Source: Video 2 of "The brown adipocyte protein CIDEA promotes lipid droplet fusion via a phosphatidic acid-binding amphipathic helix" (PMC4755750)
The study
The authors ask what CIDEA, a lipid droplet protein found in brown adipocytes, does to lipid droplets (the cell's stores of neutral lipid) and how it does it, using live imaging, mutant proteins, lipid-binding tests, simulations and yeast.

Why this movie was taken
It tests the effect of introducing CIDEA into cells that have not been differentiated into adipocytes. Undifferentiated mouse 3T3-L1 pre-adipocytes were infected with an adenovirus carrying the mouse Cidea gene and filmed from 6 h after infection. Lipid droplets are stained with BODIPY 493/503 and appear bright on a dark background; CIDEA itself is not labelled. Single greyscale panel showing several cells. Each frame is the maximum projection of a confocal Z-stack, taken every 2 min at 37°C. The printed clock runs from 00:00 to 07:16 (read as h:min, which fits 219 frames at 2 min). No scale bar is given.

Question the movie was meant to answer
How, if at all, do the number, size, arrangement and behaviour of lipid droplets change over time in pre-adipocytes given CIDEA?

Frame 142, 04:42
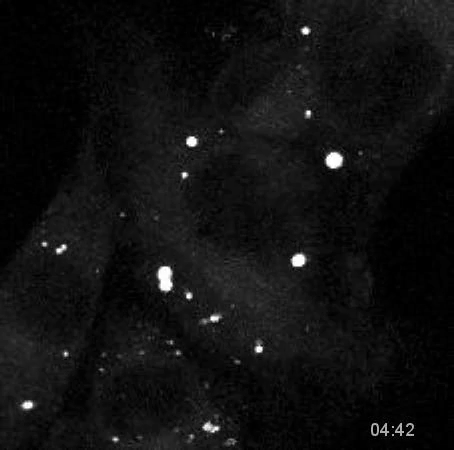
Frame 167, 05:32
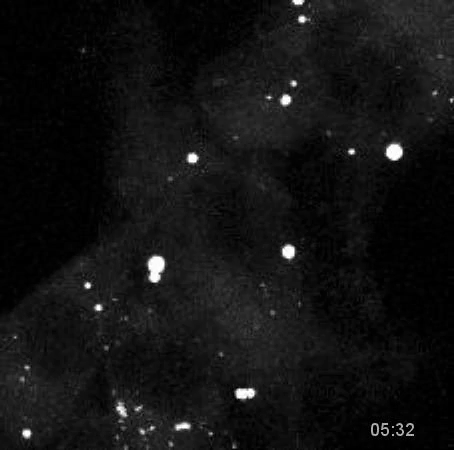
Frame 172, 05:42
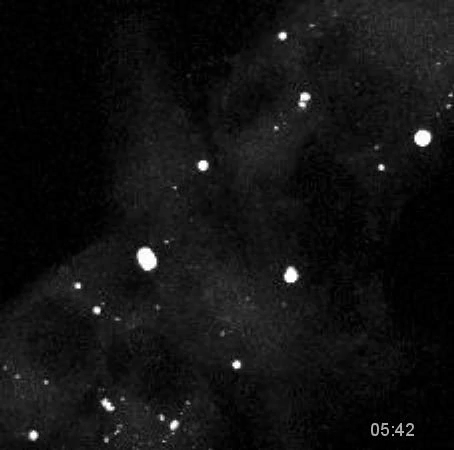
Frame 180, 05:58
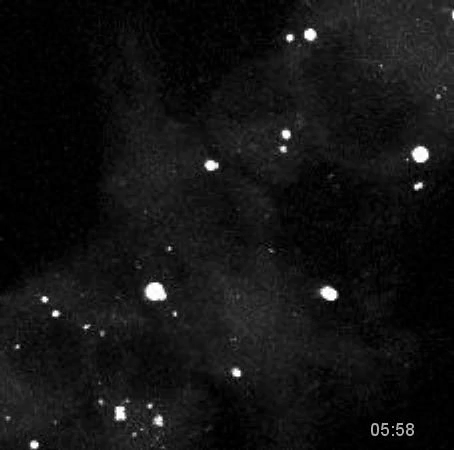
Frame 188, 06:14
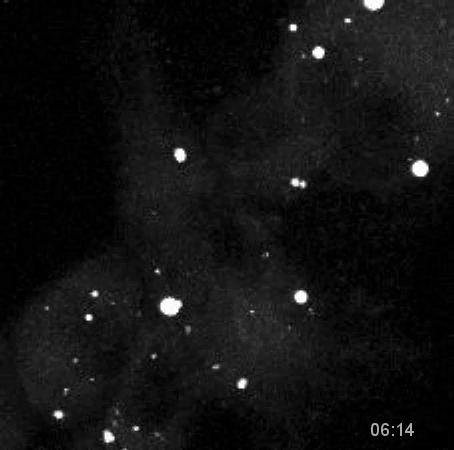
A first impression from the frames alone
An unequal pair stays close for about an hour without the smaller droplet emptying. Frames: the body is two-lobed at 05:10 and 05:22. It looks like a larger and a smaller droplet from 05:34 to 05:48, is apart at 05:58, then touches, loosens and touches again to 06:14. The smaller droplet is still there at roughly the same size. Elsewhere in the movie, buds on larger droplets disappear in about 10-30 min. Established: higher pressure in the smaller droplet should push lipid into the larger once CIDE protein permits flow. Inference: attachment and lipid transfer are separable here, and this contact holds but barely conducts. Too little CIDEA at the contact, or a different surface coat, could explain it. The background and the notes treat the separation as weak tethering, but not the lack of transfer.

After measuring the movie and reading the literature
Two neighbouring droplets that touch but don't merge
In one cell given the fat-droplet-fusing protein CIDEA, a single pair of unequal droplets stayed close for about 78 minutes without the smaller one emptying, but the two also came visibly apart, so the movie does not show a held contact that blocks lipid flow.

What could not be tested comes first: whether the two droplets really touch (Z-stacks), whether CIDEA sits between them (unlabelled), whether lipid is exchanged (no tracer), and what happens without CIDEA (no such movie). Everything below concerns one pair in one cell.

CIDEA docks lipid droplets and lets lipid pass from the smaller to the larger. The first reader saw an unequal pair stay together for an hour without the smaller emptying and proposed a contact that holds but barely conducts.

The pair is real and travels together from frame 155 to 194, about 78 minutes. The smaller droplet persists. Its radius shows no significant change; its intensity falls by roughly 18% per hour, with wide error. Emptying within two hours would have been detected, a loss over about four hours or more would not. Two left-cell droplets kept their intensity, so bleaching is not responsible. The droplets are only about 0.6 and 0.4 um in radius and partly saturated.

The continuous contact is not confirmed. The centres lie at touching distance in 30 of 39 frames, including 20 in a row, but are further apart in nine. The valley between them is clearly dark in six frames. Gap frames do not show faster droplet movement, though motion during the Z-stack does distort single frames elsewhere.

I favour a weak, reversible association without an established conducting contact, at about 0.5. Two results go against me: the 40-minute unbroken run, and the comparison with a left-cell pair that is never within 9 px in 58 frames, which argues for some real tether. The main rival is slow normal transfer followed by undocking. The one draining pair I measured also showed no donor shrinkage for about 68 minutes before draining, the paper's Fig 1D pair needs 5 h 36 min, and CIDEC transfer starts slowly. Conversely, a conductance from that one pair predicts emptying here in 5-26 min, which favours either no dock or the reader's blocked dock. In Video 1, one measured unequal companion persists for about 2.4 h.

The paper shows this pair in Fig 1B without comment and already separates docking from transfer. For CIDEC, over 90% of 100 juxtaposed pairs were transferring, leaving a minority. What remains is one more example of a known kind; cause untested.

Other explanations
(1) Docked contact in the slow early phase of normal CIDE transfer, later undocking; about 0.28. For: the 40 min run; downward intensity trend; Fig 1D pair takes 5 h 36 min; 1 of 1 measured draining pair here (central) kept donor radius about 6.1-6.9 px for f123-157 (about 68 min) before falling to 2.8 px by f187; CIDEC transfer starts slowly and accelerates. Against: the pair parts; a conductance calibrated on that single central pair predicts emptying in about 5-26 min (crude).
(2) A held contact that does not conduct (the reader's reading), from low CIDEA or a different coat; about 0.12. For: the 40 min run, the persistence and the conductance estimate. Against: gaps in 9 of 39 frames and the possible slow loss. Neither CIDEA nor coat is imaged.
(3) Untethered neighbours or projection only; about 0.1. For: a third droplet accompanies the pair f158-170. Against: 30 of 39 frames at touching distance; simultaneous fading.

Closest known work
Nearest: PMC4755750 (opened, source): docking and transfer are separable and transfer can take hours; it uses mutants, cell classes and fixed cells. What is left as new is only one live wild-type pair that touches, loosens and touches again without emptying.
PMC9989828 (opened in passages): live CIDEC pairs, minutes to hours, slow start then acceleration; of 100 juxtaposed pairs >90% were transferring, leaving a minority that were not. Differs: CIDEC, oleate-loaded HeLa cells.
PMC3237475 (opened in passages): FSP27 clustering then fusion as two sequential steps.
PMC6468517 (opened in passages): review, nothing closer.
Gong 2011 could not be opened under the id tried, and Fig-level data in it are not used.

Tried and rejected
Automatic tracks of isolated controls jumped between objects and were discarded; the left-cell pair was measured by direct detection. Fits fail when lobes overlap (f167, f177), when the large lobe doubles (f179) and for the small lobe in f159 and f180; these were excluded from trends, and the f159 and f180 edge gaps are overestimates. Bleaching rejected. I looked for buds on two further droplets of the central cell (f131-219): I saw mostly single-frame elongations, partly motion and with some tracking losses, so they give no usable bud lifetimes. The reader's 10-30 min benchmark was therefore not confirmed; the only draining donor measured took about 60 min to go from radius about 6.4 to 2.8 px. My earlier statement that staying close is 'ordinary' rested on one other pair and is narrowed. That left-cell group also appears to touch at f113 and f145; identities were not tracked there.

